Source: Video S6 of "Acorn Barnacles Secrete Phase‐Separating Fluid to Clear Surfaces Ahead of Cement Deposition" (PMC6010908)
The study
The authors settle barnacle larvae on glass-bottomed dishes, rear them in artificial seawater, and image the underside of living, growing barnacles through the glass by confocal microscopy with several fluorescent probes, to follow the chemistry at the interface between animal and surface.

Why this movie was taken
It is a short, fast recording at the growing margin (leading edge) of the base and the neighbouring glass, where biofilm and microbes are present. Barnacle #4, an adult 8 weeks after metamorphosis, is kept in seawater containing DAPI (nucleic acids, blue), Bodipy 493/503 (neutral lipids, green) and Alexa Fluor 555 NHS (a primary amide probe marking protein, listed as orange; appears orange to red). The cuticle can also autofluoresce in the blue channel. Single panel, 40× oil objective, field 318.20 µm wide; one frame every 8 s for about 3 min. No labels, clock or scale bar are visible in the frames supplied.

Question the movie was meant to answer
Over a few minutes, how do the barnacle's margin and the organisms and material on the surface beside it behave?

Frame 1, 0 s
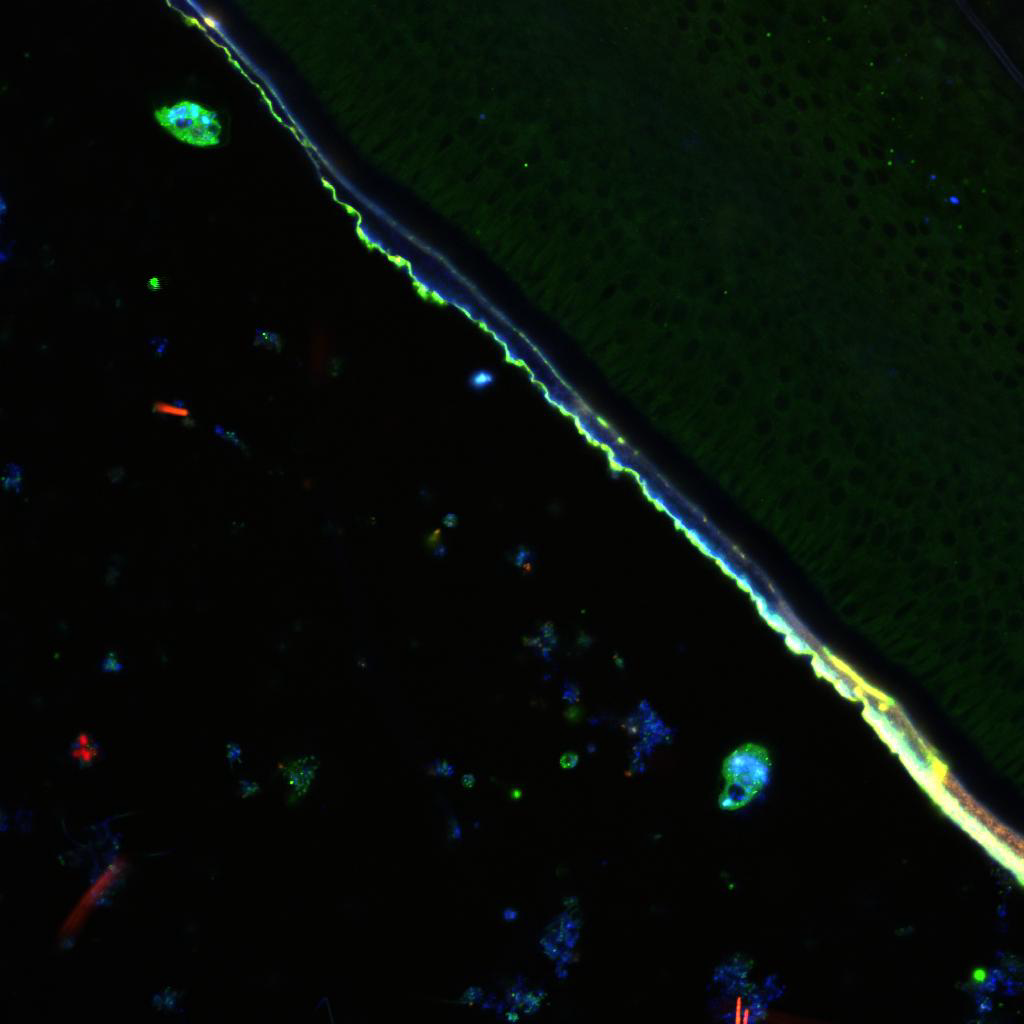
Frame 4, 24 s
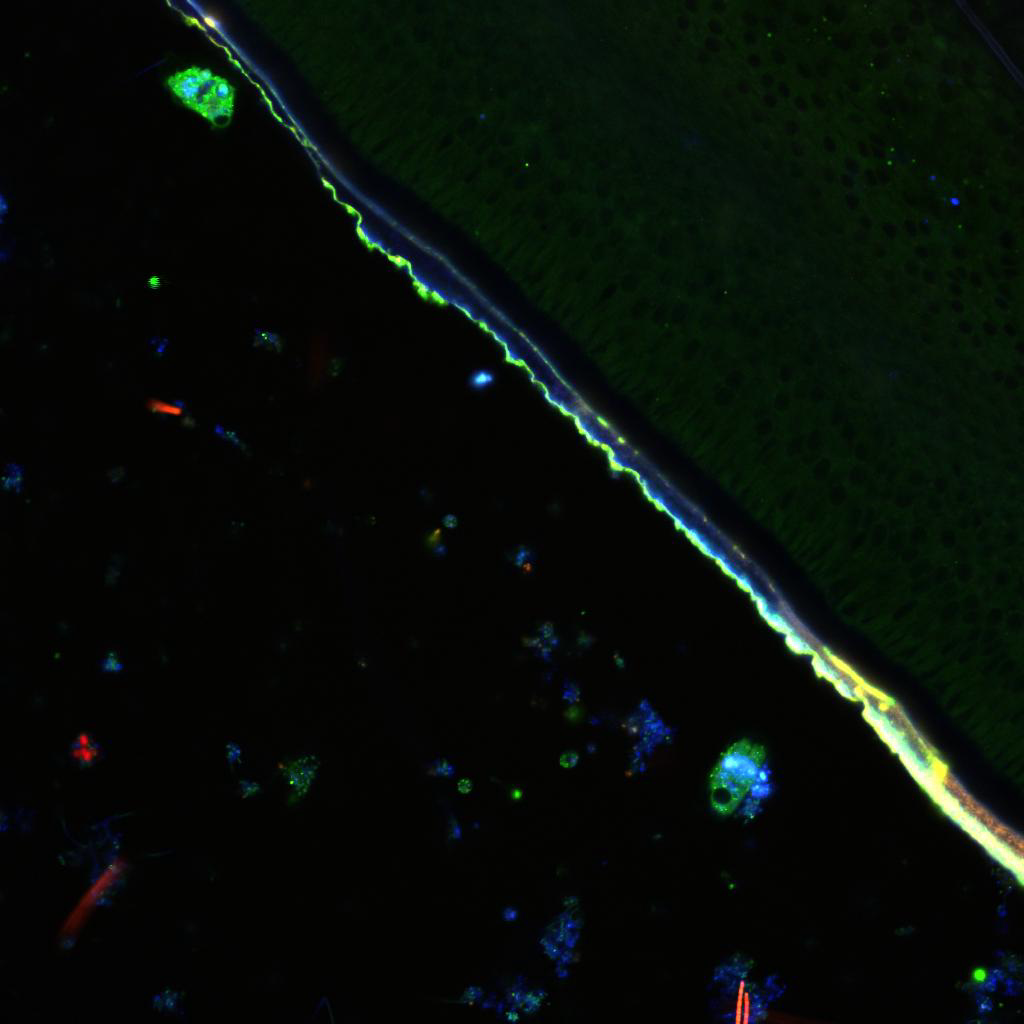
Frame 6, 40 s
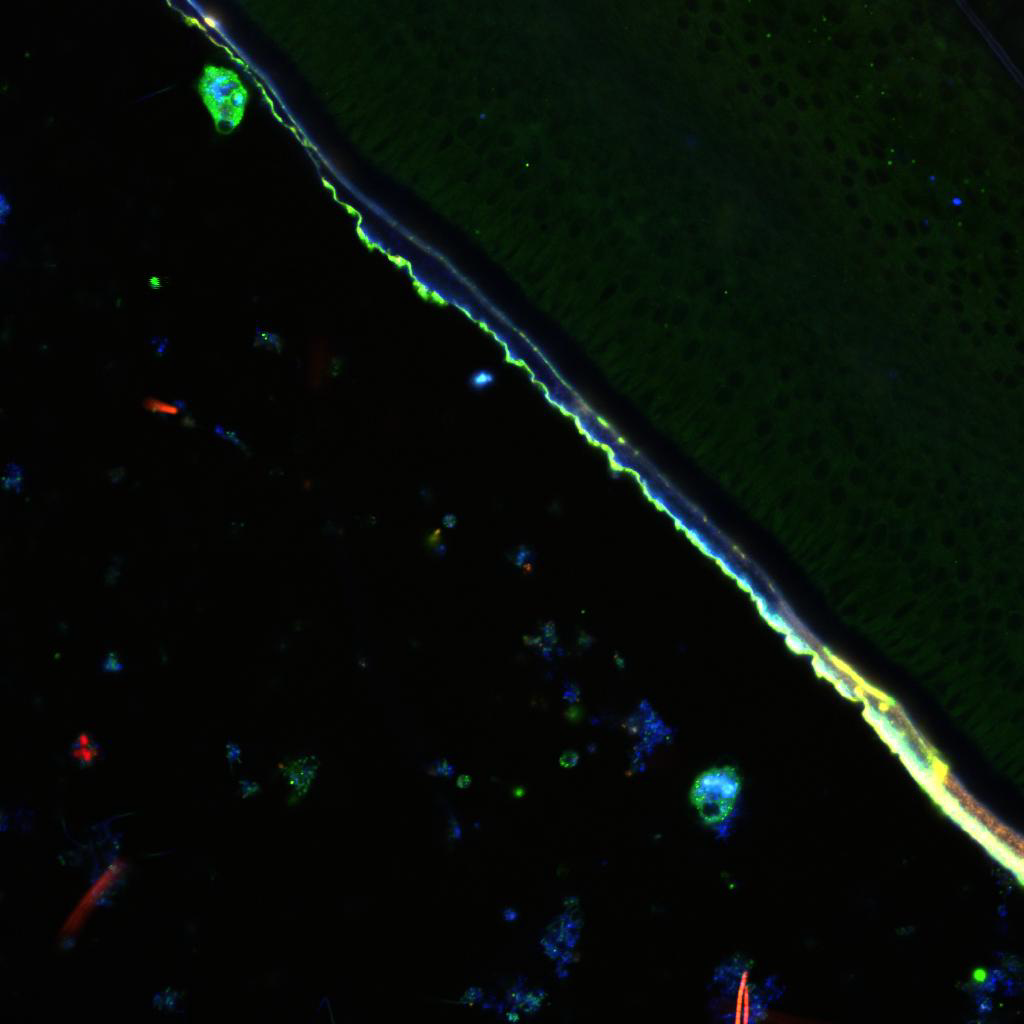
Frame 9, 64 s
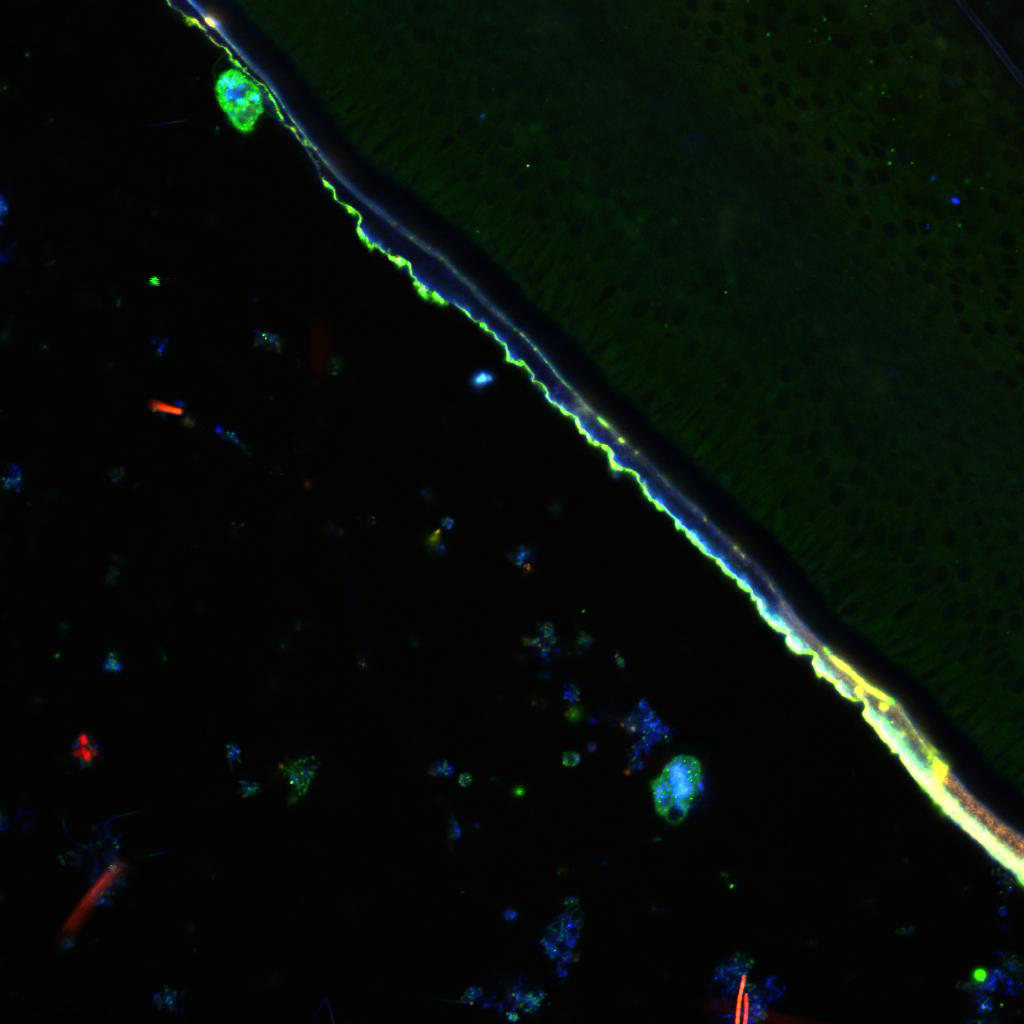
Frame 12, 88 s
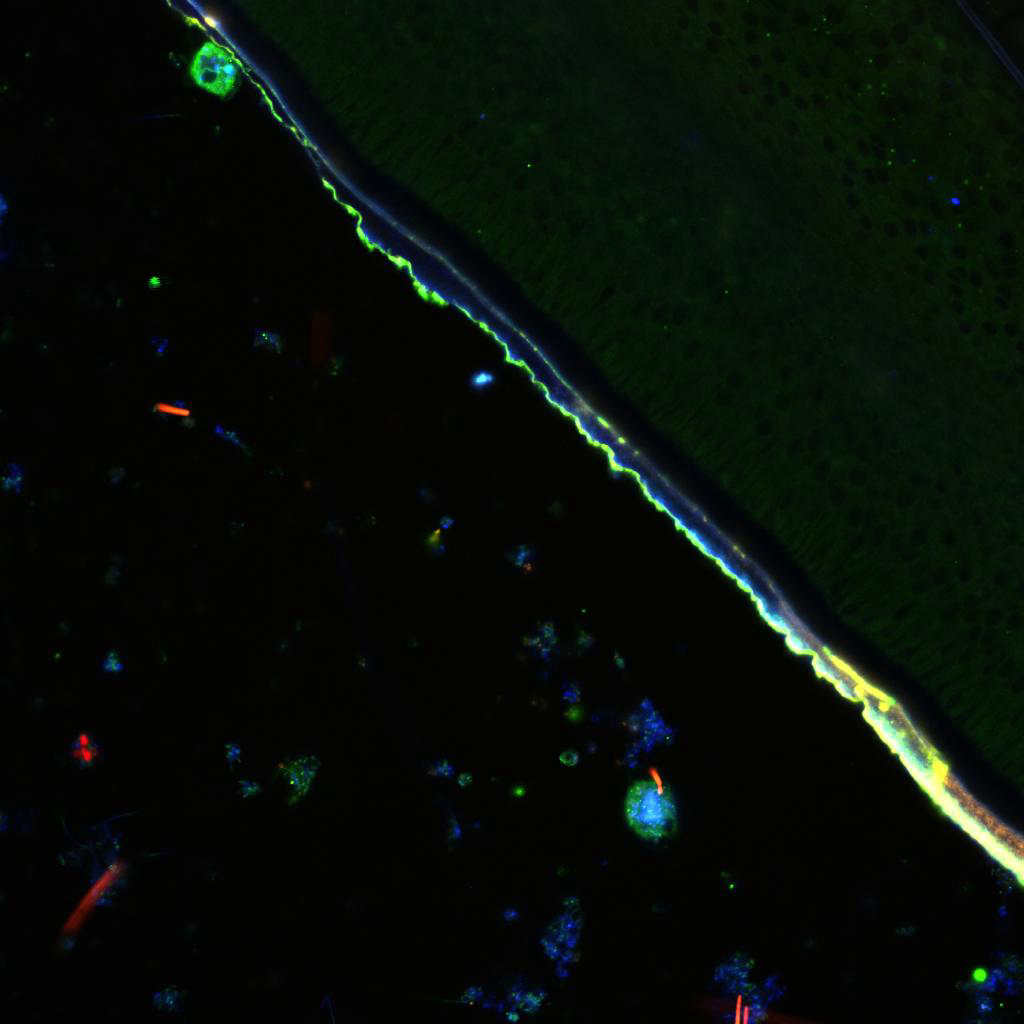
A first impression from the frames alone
A strip of glass next to the margin is almost free of stained biofilm. Seen: DAPI-rich clumps, rods and small cells lie mostly beyond roughly 35-40 µm from the lip. The strip between is nearly empty except for one compact DAPI-bright particle about 10 µm off and the first protist. The notes do not mention this. Inference: the barnacle may clear or condition the surface before it advances, by secretion, by fluid flow or by shedding loosely held biofilm. Grazing by protists that patrol the edge is an alternative, and so is chance in one field. At the roughly 2 µm per hour given in the summary for another animal, such a strip would be about 20 hours of advance, so clearing would precede growth by a long time.

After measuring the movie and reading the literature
Nearly bare glass beside one barnacle's edge
In one field, the glass just outside a barnacle's edge holds far fewer stained clumps than glass farther away, but none of five other movies of three or four other animals shows such a bare strip along the whole edge, so a general clearing ahead of the animal is not supported.

The tests that would settle cause, namely a full perimeter scan, an inert or dead control, and hours of tracking in this animal, cannot be run here. The repeat test could be run, and came out against a general claim: 0 of 5 other movies show a bare strip along the margin.

What is seen. In one field of one barnacle, stained cover is 0.02% at 20-30 µm from the lip and 0.69% at 10-20 µm, against about 4-6% from 40 to 160 µm. All five margin segments are below 0.5% at 15-25 µm. One particle sits 9 µm off. Cover also falls to 2% at 160-190 µm, so the far glass is uneven too.

How surprising is it? Counting objects over 10 µm² within 30 µm gives 1 where 5.8 are expected (P 0.013). Grouping neighbours, which is fairer for clumps, gives P between 0.035 and 0.15. Sliding the lip-shaped strip over the far glass finds one as empty in 0.24% of 844 overlapping shifts. That last result favours a real deficit and goes against my reading. The width, however, varies from about 25 to over 130 µm.

Other animals. Outside the front, cover at 8-15 µm compared with the farthest bin is 78 and 40% in S1, 76 and 39% and 76 and 22% in two frames of S4, and 48 and 38% and 58 and 44% in two frames of S7. Biofilm also meets the front in S5. S2 is mixed: its lower half has 3% at 3-8 µm and 9-13% beyond, while the upper half is densely covered. Biofilm density, age and lens differ, so these are imperfect controls.

Cause, untested. The source paper's clearing fluid leaves a non-labelled zone between the leading edge and a lipid-rich front, and oxidises biofilm within 10 µm (Figure 4). The green scalloped border in S6 looks like that front (inference), so the strip lies beyond the described zone. Grazing was tested on one protist: cover in its track was 8.88% before and 8.61% after. Another protist hugs the lip, and repeated grazing is not excluded. The first reader's 20 h lead becomes 8-9 h at the paper's mean growth.

Verdict: the observation holds for this field. The idea that the barnacle clears ahead is already the paper's title; the wider strip outside the front is unreplicated, and patchy biofilm with local history is the likeliest cause, not a demonstrated one.

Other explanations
1. Clearing or conditioning by the barnacle's secretion tens of µm ahead (about 18%). For: the deficit follows the lip in 5 of 5 segments at 15-25 µm; the source paper shows a cleaning fluid with a lipid and oxidant front. Against: the paper's cleared zone lies between leading edge and lipid front, and its oxidation reaches 10 µm beyond; the S6 strip is outside what appears to be that front; biofilm meets the front in S1, S4, S5 and S7.
2. Protist grazing (about 15%). For: one protist travels along the lip. Against: tested on the second protist, cover in its swept track was 8.88% before and 8.61% after (unswept glass 4.55 and 4.49%), so no removal in one pass. The lip protist's track was not testable this way, and repeated passes over days are untested.
3. Focus, tilt, display or compression as main cause (about 5%). Against: in-focus particle inside the strip, no drift, strip crosses the field centre.
4. Water flow, shading or shell movement (about 7%): not testable here.

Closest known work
PMC6010908 (opened; the source, and the only paper opened). Same: secretion clears biofilm ahead of growth. Differs: its cleared zone is behind the lipid front, with effects to 10 µm outside. Left as new: only a bare strip about 25-50 µm wide outside the front, in one field. Gohad et al., as described in PMC6010908 (not opened): a void between biofilm and the larva's adhesive plaque. PMC7763514 and PMC9456119 (search abstracts only): surface protists preying on marine bacteria, no barnacle edge. Ten-search limit not exhausted (6 used), so absence from print is not shown.

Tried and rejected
A check returned no output and was rerun in changed form as a check. Automatic front tracking locked onto inner structures or biofilm in S7 frames 1, 10, 25, 50, 60 and S4 frame 1; those numbers are discarded. Hand-drawn borders are the comparison; bins nearest the front may include its glow, so I rely on 8 µm outward (10 µm in S5). S5 has a high noise level after its own background was subtracted, so its percentages are weak and only agree with the picture in a check. Following fixed clumps to the advancing edge was not achieved.

